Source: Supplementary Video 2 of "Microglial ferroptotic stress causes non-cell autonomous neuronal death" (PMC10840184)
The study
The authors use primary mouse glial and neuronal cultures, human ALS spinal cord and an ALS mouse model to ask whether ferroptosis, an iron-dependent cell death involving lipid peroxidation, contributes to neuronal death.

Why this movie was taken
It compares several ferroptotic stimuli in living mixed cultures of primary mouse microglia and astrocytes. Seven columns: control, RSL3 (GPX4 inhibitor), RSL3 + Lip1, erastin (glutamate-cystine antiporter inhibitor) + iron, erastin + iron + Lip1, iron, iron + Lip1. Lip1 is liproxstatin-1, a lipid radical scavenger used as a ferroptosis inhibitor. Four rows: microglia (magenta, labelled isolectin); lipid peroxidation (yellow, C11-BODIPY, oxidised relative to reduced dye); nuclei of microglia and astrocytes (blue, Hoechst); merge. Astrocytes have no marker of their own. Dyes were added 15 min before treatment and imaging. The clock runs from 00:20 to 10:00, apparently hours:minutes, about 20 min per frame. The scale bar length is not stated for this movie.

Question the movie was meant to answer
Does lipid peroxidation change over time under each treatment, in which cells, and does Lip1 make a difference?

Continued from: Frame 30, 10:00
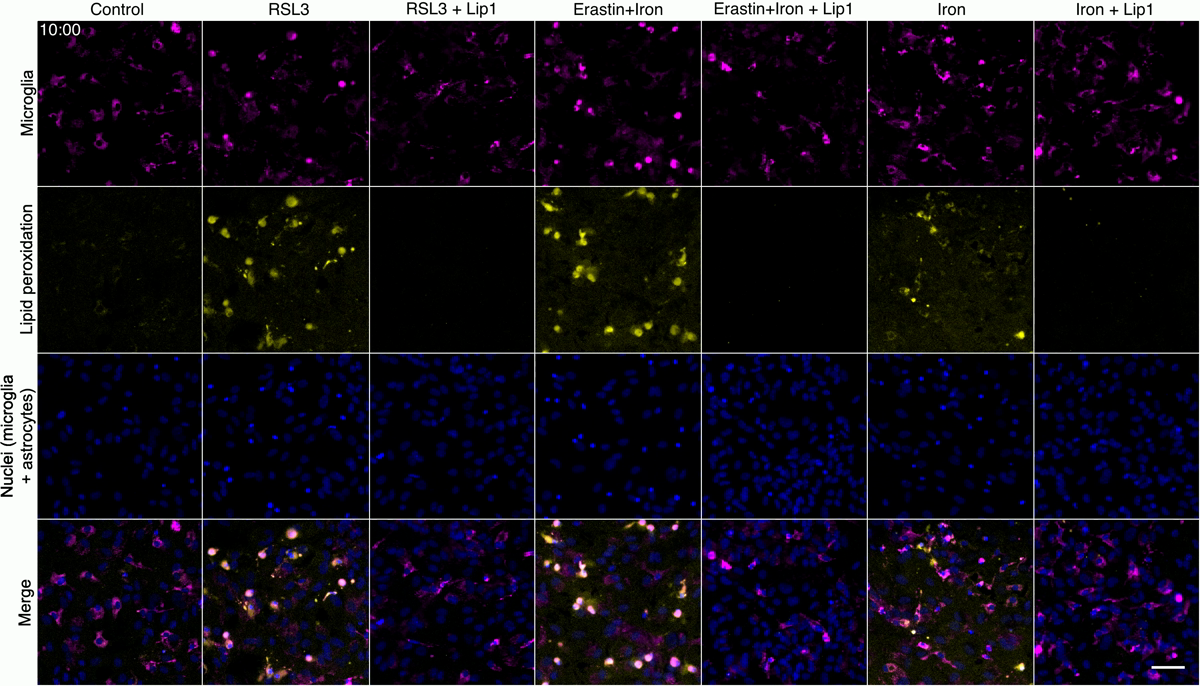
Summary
Microglia and astrocytes hold membrane lipid peroxidation in check while cystine import, glutathione and GPX4 repair keep pace with radical production. At 00:20 the defences held everywhere. Under erastin + iron they failed first: a few isolectin-positive cells were oxidised by about 01:00 to 01:40, 13 of 18 tracked cells by 02:20, and three more only at 05:00 to 05:20. Central cells swelled at 03:20; one late cell rounded, peaked at 06:40 and then abruptly lost a third of its signal without widening, suggesting a leaking membrane. RSL3 acted more slowly. Perinuclear rings and crescents were clear by 04:20, many cells became compact from 05:40, processes beaded by 08:20, and one cell ballooned at 09:00. Iron alone strongly oxidised only a few cells, some of uncertain identity, and neighbouring microglia appeared to take up the material of one from 04:40. Weak oxidation climbed in unrounded microglia, and diffuse signal rose through the surrounding cell layer under iron and erastin + iron. Lip1 cultures stayed nearly dark and kept their microglia. Large, presumably astrocytic nuclei persisted throughout. By 10:00 the rounded, oxidised cells were nearly still, consistent with death, which no marker confirmed.

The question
Lipid peroxidation rises over time, most strongly in microglia, and Lip1 prevents nearly all of it. The movie answers the timing and Lip1 parts clearly for these fields: erastin + iron is strong by 03:00, RSL3 by 05:40, and iron alone is sparse but still above control at 08:20 and 10:00, while each Lip1 partner stays nearly dark. It answers the cell-type part only partly. Most intense cells carry isolectin, which fits the iron sensitivity of microglia in human tri-cultures (PMC9829540), but astrocytes lack a marker and a few oxidised cells have little isolectin. The diffuse late rise, about three times control at 08:20 under iron and nearly as much under erastin + iron, suggests that the presumed astrocyte layer oxidises at low grade too, unless released dye explains it. One field per condition gives no measure of variability, and without erastin alone the contributions of erastin and iron cannot be separated.

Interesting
First, microglia under erastin + iron cross into heavy oxidation up to four hours apart, yet nearest neighbours switch on closer together than chance (about 50 against 80 minutes). No sharp front crosses the field, but peroxidation can pass between touching membranes in other cells (PMC11947162). I am fairly confident of the stagger, less of the clustering, which rests on 18 cells. Tracking many fields with live iron and glutathione sensors, with and without cell contact, would separate shared local conditions from spread.

Second, microglia under iron appear to dismantle a dying oxidised cell: outside its nuclear remnant, the share of its oxidised material overlapping isolectin rises from about 15% at 04:20 to 90% by 08:20, and a second cell is contacted by 10:00. Macrophages engulf ferroptotic cells through oxidised phosphatidylethanolamine (PMC8185102). I am moderately confident of uptake; optical sections with a lysosomal marker would test it. The same microglia also show slowly rising oxidation, so longer imaging should ask whether eating oxidised lipid primes them to die.

Third, Lip1 cultures look darker than untreated control, so resting glia may carry baseline peroxidation, or imaging may cause it; strong light alone can oxidise C11-BODIPY (PMC11947162). Lip1 could also protect the dye directly, so my confidence is low to moderate. Control + Lip1, varied light exposure and oxidised-lipid mass spectrometry would distinguish these.

